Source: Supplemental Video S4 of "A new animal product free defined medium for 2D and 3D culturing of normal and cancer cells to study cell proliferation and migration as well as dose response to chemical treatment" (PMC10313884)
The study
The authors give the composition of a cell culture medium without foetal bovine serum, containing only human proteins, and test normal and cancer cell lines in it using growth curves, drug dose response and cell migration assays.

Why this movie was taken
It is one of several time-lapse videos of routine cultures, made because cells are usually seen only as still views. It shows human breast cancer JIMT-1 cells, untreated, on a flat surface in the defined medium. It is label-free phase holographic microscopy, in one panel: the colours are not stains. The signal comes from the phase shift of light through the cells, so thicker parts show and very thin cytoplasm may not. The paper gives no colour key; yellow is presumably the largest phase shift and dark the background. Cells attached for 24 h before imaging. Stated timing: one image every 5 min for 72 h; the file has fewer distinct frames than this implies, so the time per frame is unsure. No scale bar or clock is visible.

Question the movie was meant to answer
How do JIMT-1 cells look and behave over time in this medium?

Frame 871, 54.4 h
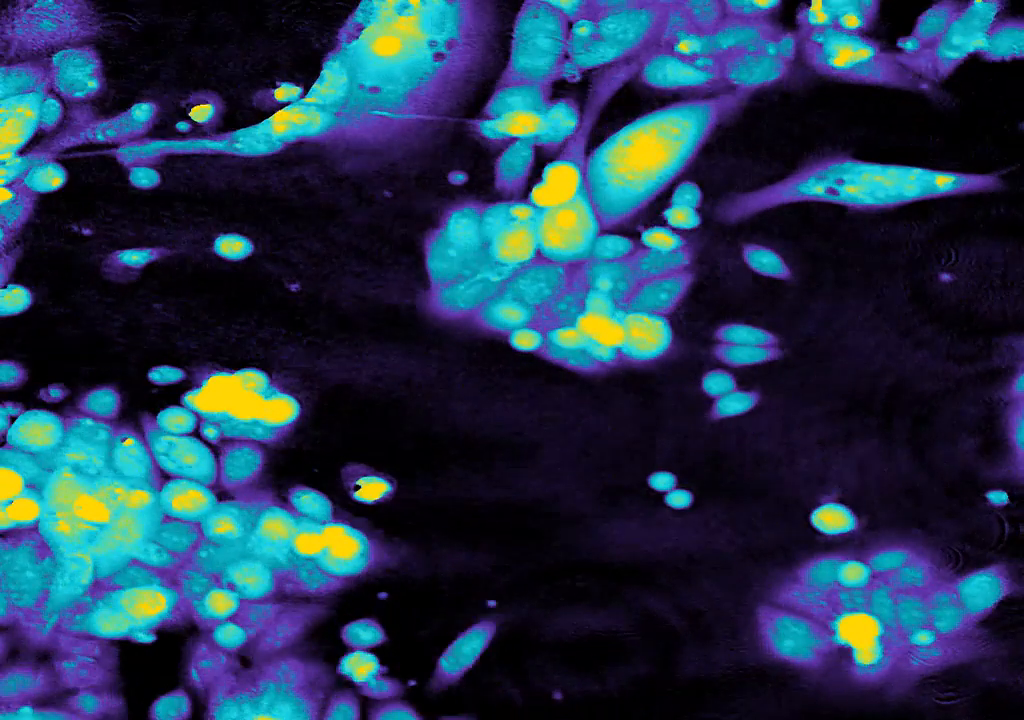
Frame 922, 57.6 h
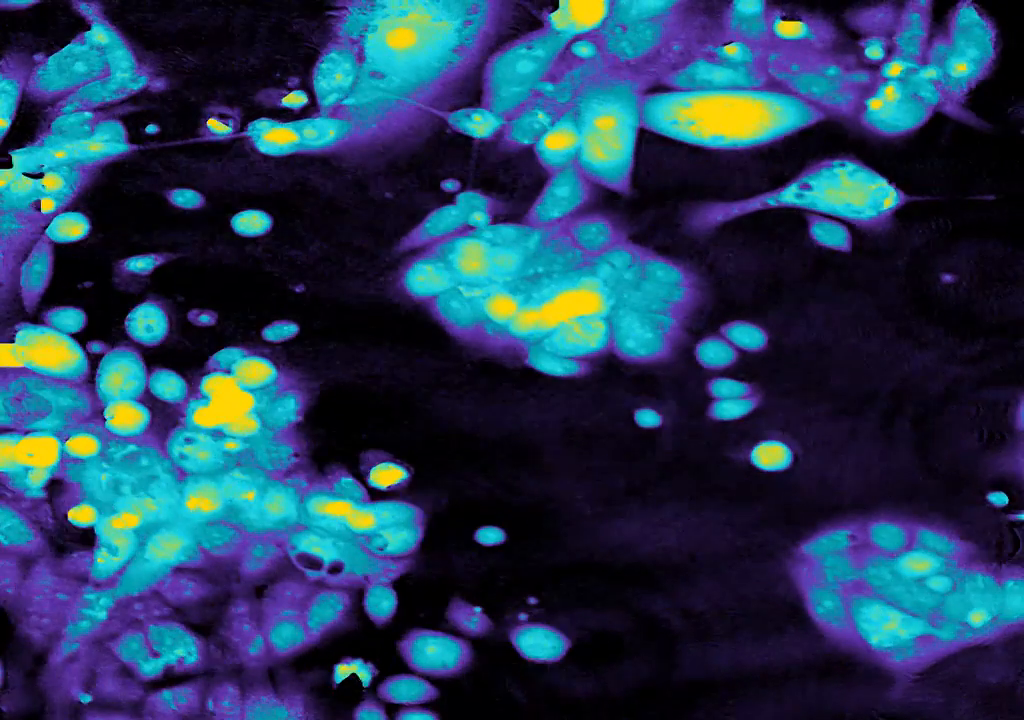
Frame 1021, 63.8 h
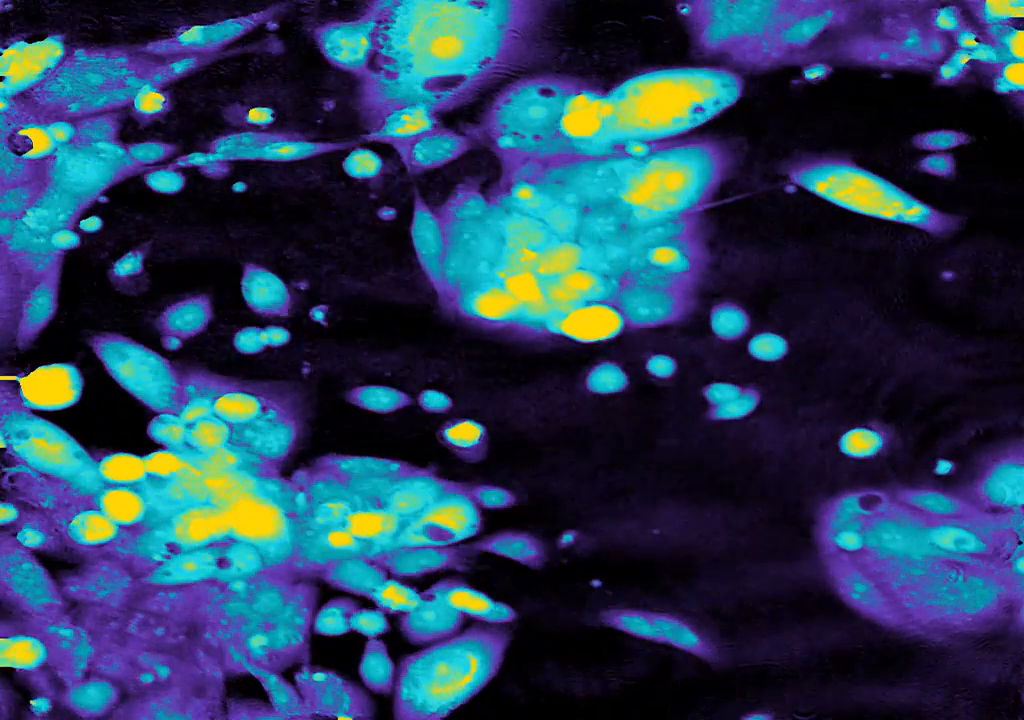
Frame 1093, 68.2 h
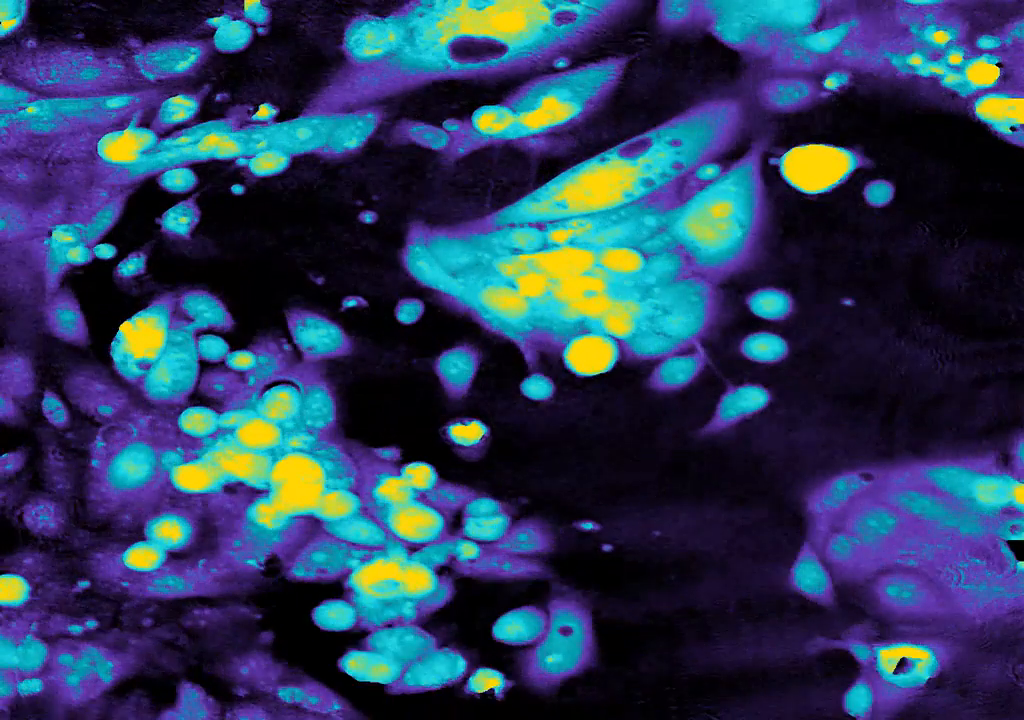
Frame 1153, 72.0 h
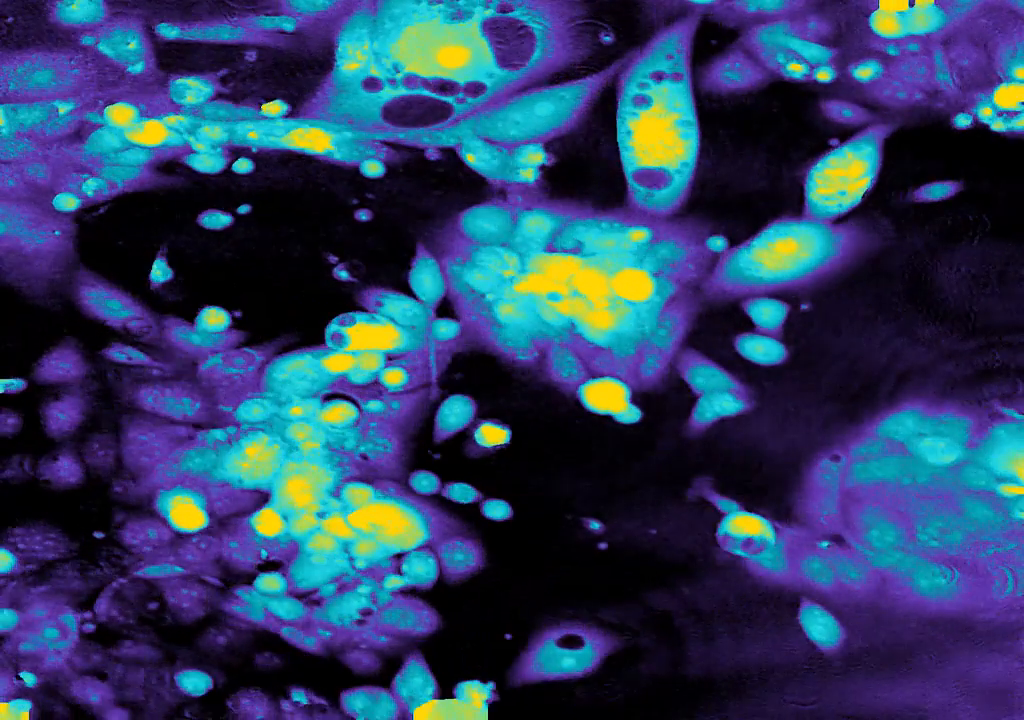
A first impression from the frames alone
A round body partly encircled by a persistent dark crescent, resembling a cell inside a cell. Seen: by 67.9 h a compact round body in the pile is capped by a sharp, low-phase arc that follows its outline. A similar capped body is still there at 68.2, 69.9 and 72.0 h, with a possible early trace at 65.8 h. Established: a round inner cell separated from its host by a crescent-shaped vacuolar space is a classic sign of entosis, described in breast and other carcinoma cells. Inference: crowding and strong contraction in this culture could favour internalisation. Several hours of persistence with the arc following the body make a single-frame phase error less likely, but a consistent phase-unwrapping error at a steep edge is the main alternative.

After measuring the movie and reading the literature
Fluid crescent beside a rounded breast cancer cell
In one rounded cell in one movie, a small bubble-like ring beside it widens into a dark crescent that hugs one side of the cell until the movie ends; it looks like a real space rather than a phase error, but whether the cell is inside another was not and cannot be tested here.

This rests on one body in one movie, and the deciding tests (raw holograms, sections, membrane or two-colour labels) cannot be run on the file. Enclosure and mechanism are untested.

What is seen is solid. From about frame 1069 to the end, one rounded thick body at the top of the lower pile carries a dark cap. It grows from an earlier structure: a small ring lying beside the body at 1021-1065, with a small inclusion at some frames. Between 1065 and 1083 the ring opens into an arc as the body rounds up and overlaps it. The cap then stays on the body's free side while it rounds, flattens and rounds again. Tracking of the ring before about 1039 is weak, so continuity there rests on the eye.

A phase-wrap fault is unlikely but not excluded. One wrap in frame 1093 steps 74-81 units in one pixel. The arc is a two-sided dip to background level; it is smooth at 1093, but steeper at 1083 and 1101, with steps of about 20-24. An automatic arc detector missed this arc at 1109 and flagged other bright bodies (5 of 19 at 1083, this one included; 2 of 15 at 1145), so rarity of the arc was not established.

Is one cell inside another? In adherent MCF7 cultures entosis is ordinary, 1.5-2% of cells and lasting hours, and occurs without treatment. That makes it plausible here. But no entry is seen back to frame 901, the arc spans mostly 140-230 degrees and never closes round the large body, no crescent nucleus can be identified, and the body neither degrades nor leaves. In the published stages close contact comes first; here a fluid ring came before the arc.

Fluid vacuoles appear in several cells late in the movie, and a ring-shaped vacuolated cell comes and goes nearby at 937-1001. The simplest inference is a rounded cell overlying or indenting a vacuole (about 50%). Cell-in-cell is about 30%, an open cleft about 15%, artefact about 5%.

Of five other movies opened, one (S5, JIMT-1 spheroid) shows a giant cell with a round body within its vacuole outline, with the same ambiguity. The other four were only sampled and are not negatives.

The paper passages, the supplement and Figs 4 and 5 do not report this. The nearest opened paper is PMC5624876. What remains is at most a possible new example of a known kind.

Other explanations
1. True cell-in-cell (entotic or similar), about 30%. For: round body, crescent space, persistence; entosis occurs in untreated adherent MCF7; the S5 giant cell. Against: no entry seen back to 901, no full ring or host rim round the large body, no crescent nucleus identifiable, no degradation or exit by the end. In the published staging the inner cell is first in close contact with the vacuole membrane and then shrinks; here a fluid ring preceded the arc. A small body did sit inside the early ring, which fits a small inclusion or protrusion and leaves this rival open.
2. Open cleft between stacked cells, about 15%. For: medium-level phase, cap on the free side of the pile. Against: it begins as a small closed-looking ring.
3. Phase-unwrapping error or edge ringing, about 5%. For: 2 of 3 arc profiles have steep single-pixel steps of 20-24 units, and other bright bodies sometimes score dark arcs. Against: those steps are about a third of the one wrap measured, the dip is two-sided, it grows from a ring, and it persists for about 5 h.

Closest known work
Nearest, opened (passages): PMC5624876. Adherent MCF7 and A431 show constant 1.5-2% entosis, a rounded inner cell in a large vacuole, stages of about 1, 7, 3, 3 and >24 h; of 13 traced MCF7 pairs, 9 inner cells were degraded and 4 exited. Same: adherent carcinoma culture, round body, crescent space, hours. Differs: enclosure proven there by correlative electron microscopy, not here. Left as new: only a possible example in JIMT-1 in this medium, N = 1, with the space seen before the arc.
PMC5505699 (opened, passages): division-linked entosis in untreated adherent MCF7 and HCT116. No division of this body was established here.
PMC10095369 (opened, passages): entotic figures in breast tumours more frequent in HER2-positive cases; needs at least 4 of 6 features that this movie cannot supply.
PMC11542918 (opened, passages): giant single vacuoles without inner cells in detached, actin-disrupted mammary cells, told apart from entotic vacuoles. Differs: suspension plus drug.
PMC4679176 and PMC9402552: search results only, not opened. No paper on entosis in JIMT-1 surfaced in the searches made, which is not proof of absence.

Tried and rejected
Phase-wrap error: made unlikely, not excluded (3 arc profiles against 1 wrap; raw phase not available). Single-frame or repeated-frame fault: rejected, consecutive kept frames all differ and the arc persists (a check ran out of memory). Uniqueness by arc detector: failed, it missed the visible arc at 1109 and flagged other bodies. Circle-fit radii: too noisy to use. Entry of a cell from outside: looked for back to 901, not seen. S5 as proof of entosis: not accepted, overlap looks the same. My first draft said the vacuole preceded contact with the body; corrected, since the ring lies beside the body from the start and precedes only the arc.

